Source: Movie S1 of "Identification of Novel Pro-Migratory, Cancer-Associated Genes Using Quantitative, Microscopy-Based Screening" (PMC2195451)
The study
The authors develop a microscopy-based phagokinetic track (PKT) assay, in which cells are plated on a layer of small latex beads and their migration is read from the state of that layer. They use it to compare cell lines, drug treatments and cells carrying added genes.

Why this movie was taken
It is a live recording to set beside measurements made on still images of tracks; a companion movie shows B16-F10 melanoma cells. Here, untreated H1299 human lung carcinoma cells are on a glass-bottomed dish coated with fibronectin (10 µg/ml) and polystyrene beads, at 37 °C in HEPES-buffered medium. Single panel, 10× objective, apparently transmitted light, no fluorescent marker. In the paper's still images, intact bead layer is mid-grey, bead-free substrate brighter, and bead-loaded cells or debris dark. Caption timing: one image every 5 min over 5 h; the file has about 121 distinct frames, more than this predicts, so the interval per frame is unsure. No clock or scale bar is visible in the two frames supplied.

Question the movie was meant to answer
How do the cells move and change their edges over time, and how does this relate to the shape and borders of any marks left in the bead layer?

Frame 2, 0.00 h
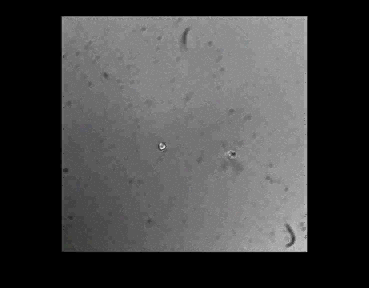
H1299 lung carcinoma cells have been placed on fibronectin carrying a carpet of small polystyrene beads, so any cell that moves must also disturb its surroundings. Fibronectin gives the cells a ligand for their integrins. In adherent cells generally, integrin binding anchors the actin network, Arp2/3-driven polymerisation pushes out a flat lamellipodium, and myosin II contraction pulls the rear along. Cells crossing a bead carpet are known to push beads aside, carry them on their surface or engulf them, leaving bare substrate behind. The experiment asks how closely the borders of that bare area record the cell's edge: its net path, or also protrusions that reach out and withdraw.

At the start, the two likely cells appear rounded and barely spread. One is a compact, refractile body with no visible lamella, as expected of a cell that has attached only recently or weakly. The other is less regular and has a dark spot on one side, possibly beads already gathered or taken up, though attached debris would look similar. Neither has a distinct bright clearing beside it, so no track is evident yet. Individual beads are not resolved, so small clearings could be missed, and a single frame cannot show whether either cell is motile.

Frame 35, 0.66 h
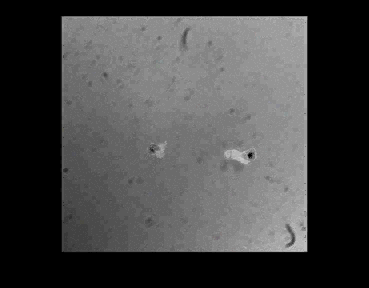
Both cells have attached, polarised and begun migrating, each stripping beads from the fibronectin. The cell that began compact and refractile loses its bright outline early, as expected when a rounded cell flattens. It then darkens and shifts only about a body length, leaving a small clearing. The other cell moves steadily farther, and its clearing lengthens into a continuous track about as wide as the cell.

The dark spot in this faster cell travels with it and grows, so gathered beads now seem likelier than attached debris. A pale rim surrounds this dark centre, probably a thin lamella. In other crawling cells, retrograde actin flow carries surface particles inward, where some are engulfed.

The borders already record more than the cell-body path: the slower cell leaves a narrow spur opposite its direction of travel, and the faster cell's track bulges sideways just behind it. These may mark withdrawn protrusions or retracting tails, but the edges are too poorly resolved to tell.

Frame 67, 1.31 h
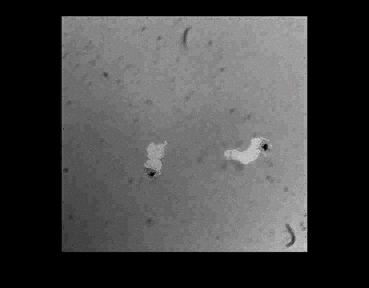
Both cells turn and keep crawling into intact beads, so direction is being reset while adhesion and traction continue. The cell I called slower now covers at least as much ground as its neighbour. It swings roughly a right angle, draws out a tapered tail across its own clearing by 0.98 h, then shortens as its body advances. Probably the front advanced while rear adhesions held, until myosin-driven contraction released them.

Its diffuse darkness condenses into a black centre, matching the other cell and strengthening the case for gathered beads, though surface-bound and engulfed beads look alike here.

The neighbour turns twice: it veers to one side until about 0.95 h, then swings back by roughly 65°, so its track forms an S-shaped bend with little change in overall course. It trails thin strands during the first turn, and the outer sides of its bends are cleared beyond its dark centre's path by about the reach of its pale rim, probably by a lamella since withdrawn.

The borders carry shape history as well as path. The old spur persists, so the bead layer keeps its marks. The new track of the first cell pinches where the cell passed while tapered, then widens where it respread with a pale rim.

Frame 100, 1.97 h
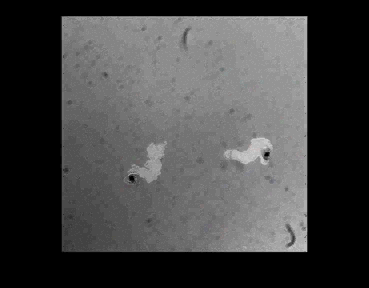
The cell with the old spur repolarises twice, so its runs are now short. After 1.31 h its forward advance weakens and it drifts obliquely, while its pale rim already spreads on the new side by about 1.4 h. The bead-laden centre commits to that side by about 1.57 h, a turn of somewhat more than a right angle. Spreading and drift overlap, so a lamella probably helps set the new direction, with fresh integrin adhesions bearing traction, but the frames do not show it acting strictly first. The cell stretches around 1.75 h. From about 1.85 h its dark centre elongates crosswise and swings off again at roughly a right angle, leaving a small lobe at the corner.

Its abandoned front leaves an end of bare substrate beyond the dark centre's path, and the new branch starts narrower than the older clearing, with an uneven, lobed edge. This strengthens the idea that borders record protrusions and cell shape as well as net path.

The neighbour curls around its bend but travels only about a body length. By 1.97 h a bare-looking lobe extends past its dark centre, either substrate cleared by a protrusion or a thin lamella still in place. Track area can therefore grow with little net displacement.

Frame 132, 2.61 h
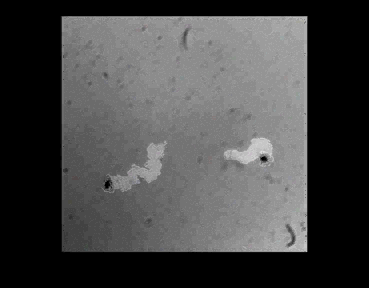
The two cells now show different modes of migration: one persists while the other backtracks over substrate it has already cleared. The cell with the old spur holds a nearly constant direction and fairly steady pace for about two body lengths, so its polarity is probably stable. Its pale rim still changes shape, at times spreading across the direction of travel, and the new track is left with scalloped sides. Brief lateral protrusions probably cut these scallops as the bead-laden body passes.

The neighbour's dark centre draws back into its own clearing until about 2.2 h, then reverses, and by 2.61 h it has re-entered the lobe with a pale rim pushing just beyond and a small bulge reaching past the track's side. Once the body had drawn back, by about 2.1 h, the lobe was as bright as the older clearing and stayed so until the cell returned. This favours bare substrate cleared by an earlier protrusion over a lamella still in place. The backtracking stripped few new beads: this cell's cleared area grew by less than a tenth while the other's grew by about half. Track area can therefore miss movement as well as exceed net displacement.

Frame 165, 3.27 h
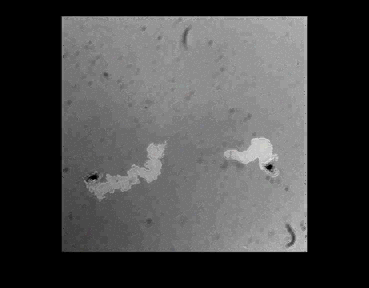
Both cells reorient into fresh beads, but differently. The cell with the old spur keeps its course and pace until about 2.8 h, then slows to less than half that speed, so the stable polarity I inferred was temporary. From about 2.95 h its dark centre elongates across the former path and moves off to one side at roughly a right angle, while a ragged extension on the opposite side, visible from about 2.9 h, is left behind. By 3.27 h that extension has become a pointed corner of bare substrate that the dark centre never crossed. It was probably a losing protrusion that became the rear and detached as contraction pulled the body away, though a stretched tail would leave a similar mark.

The neighbour finally leaves its cleared lobe. Its dark centre only creeps, about a third of a body length from 2.7 to 3.15 h, while its pale rim spreads sideways. By 3.27 h the rim tapers forward and the centre steps ahead at more than twice that speed, still less than a body length in all. A small side projection persists at the track edge. Protrusion therefore seems to shape the border before the body commits to a direction.

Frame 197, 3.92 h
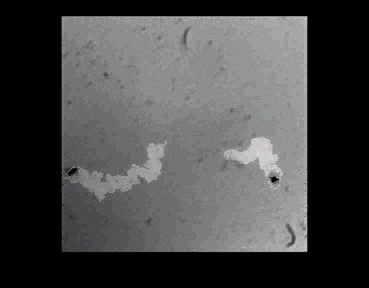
Both cells now carry through the directions they had just chosen, so traction is again turning into displacement. The cell with the old spur advances in bursts. It is stretched and slow until about 3.4 h, then surges until 3.61 h as its dark centre becomes compact. It nearly stalls until about 3.8 h while the centre stretches again, and then advances once more. Slow stretching followed by a surge with shortening would fit front extension and then rear release, although the second advance begins while the centre is still stretched. The cell covers nearly two lengths of its dark centre and nears the edge of the field. Its path bends back toward the earlier heading, so the roughly right-angled turn I described was more a sidestep than a lasting reversal of course. The abandoned corner persists, and a bare lobe beside a notch of intact beads marks where the stretched cell had lain.

The neighbour advances about one body length, briefly fastest between about 3.57 and 3.71 h. Its dark centre follows ground the pale rim had occupied at 3.27 h, and the rim bulges sideways around 3.59 h. A bare shoulder remains there after the body passes, supporting the idea that temporary lamellae widen the track beyond the body's path.

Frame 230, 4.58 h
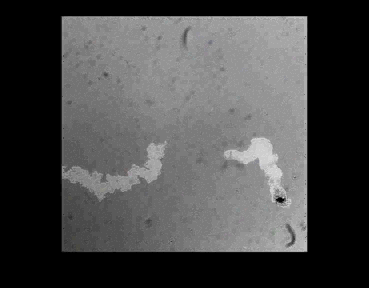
The remaining cell keeps crawling into intact beads, probably through front extension followed by rear release, then slows as its leading edge widens. At 4.04–4.14 h dark strands trail from its bead-laden centre over cleared substrate. By 4.24 h they are nearly gone and the centre is compact and turned crosswise, probably because rear adhesions let go under contraction; the cell moves fastest around this step, from about 4.12 to 4.28 h. The substrate crossed while the cell was tapered remains as a narrow neck, just past the wide shoulder left by its earlier lamella, so track width again records cell shape.

After about 4.3 h the centre slows to roughly a third of that speed, while the pale rim extends forward and to one side. That may foretell a turn, but the body has not yet followed.

The cell with the old spur crawls out of view by 4.24 h. Its empty track keeps its corner, notch and lobes, confirming that these borders are marks in the bead layer that need no cell to maintain them.

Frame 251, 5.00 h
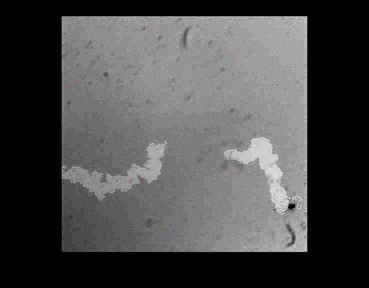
The remaining cell makes the turn its lamella had foreshadowed, again spreading the new front before the body follows. The bead-laden centre first steps along its old heading by 4.72 h, as the dark strands behind it clear. Its pale rim still borders the old front, but by 4.80 h also reaches well out to one side, about a body length from the centre. The centre does not stop: it keeps advancing and its path curves progressively toward the side front from about 4.75 h. By 4.88 h it moves almost wholly sideways, fastest after that, having turned by about 70° in all. Two fronts probably competed until adhesions under the side lamella bore enough traction and contraction pulled the body across.

The losing front leaves a blunt, rounded lobe, apparently bare, reaching beyond the centre's path. It matches where the rim had lain, so the border again seems to record a front the body never fully occupied. A thin lamella still there cannot be excluded. The departed cell's track is unchanged, so the marks endure and borders made at different times can be read together.

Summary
H1299 cells crawl over fibronectin by extending a thin front, gaining traction and pulling in the rear, probably through integrin adhesion, actin polymerisation and myosin contraction. None of these molecules is labelled here. As they crawl, the cells strip beads and leave bare substrate. At 0.00 h two cells are barely spread; by 0.66 h both are migrating and clearing tracks. Their centres become black, most likely with gathered beads, by 1.31 h.

Migration alternates between runs, pauses and sharp turns. The cell with the old spur turns near 1.4–1.6 h and again near 1.85 h, runs steadily to about 2.8 h, sidesteps, advances in bursts, then leaves view by 4.24 h. Its neighbour makes an S-shaped bend, curls, backs into its own clearing until about 2.2 h, returns by 2.61 h, then creeps and moves decisively into fresh beads after 3.15 h. It advances fastest around 4.12–4.28 h and turns again by 5.00 h. In several turns the pale rim spreads to the new side before the body has fully turned. Cleared areas persist throughout.

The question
The movie answers this partly, and fairly well for tracks as shape records. Cells move in runs broken by turns while their edges widen, taper and withdraw. Tracks narrow where cells were tapered (0.98–1.31 h, 4.04–4.24 h) and keep lobes, shoulders and corners where the rim or a stretched body had lain (1.97–2.61 h, 3.27–3.92 h, 4.80–5.00 h). Borders therefore reflect protrusion as well as body path, and they outlast the cell. Backing up and returning at 1.97–2.61 h enlarged the neighbour's cleared area by less than a tenth, so the track loses timing and repeated passes. Only two cells are followed, thin lamellae are hard to tell from bare substrate, and the frame interval is unsure: about 100 clearly different images at 5 min each would span more than 8 h, not 5.

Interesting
1. The rim reaches the new side before the body completes its turn. This is clearest at 4.58–4.92 h; at 1.4–1.57 h the centre was already drifting that way as the rim spread. Competing fronts may be settled by which adhesions bear traction. I am fairly sure of the order in the late turn, less so in the early one, and unsure of the mechanism. Image labelled actin and paxillin with traction force microscopy, then locally activate Rac.

2. The two tracks differ in texture: the cell with the old spur leaves ragged, notched sides (perimeter about 1.4 times that of a smoothed outline), its neighbour smoother, broader bulges (about 1.2 times). Many B16-F10 tracks in the companion movie are branched and spiky. This could reflect different protrusion dynamics, or local bead density and illumination. I have low to moderate confidence with one cell each. Measure edge velocity and track roughness in many cells, with bead density mapped.

3. The cells keep crawling after their centres blacken. The cell with the old spur keeps nearly the same average speed until it leaves; its neighbour slows by up to about half between 1.3 and 3.9 h, then recovers fully. Bead load may be tolerated, or beads may ride on the surface. Confidence is moderate for continued motility, low for uptake. Use fluorescent beads, a membrane marker, confocal sections and an external quencher, and compare speed across bead loads.

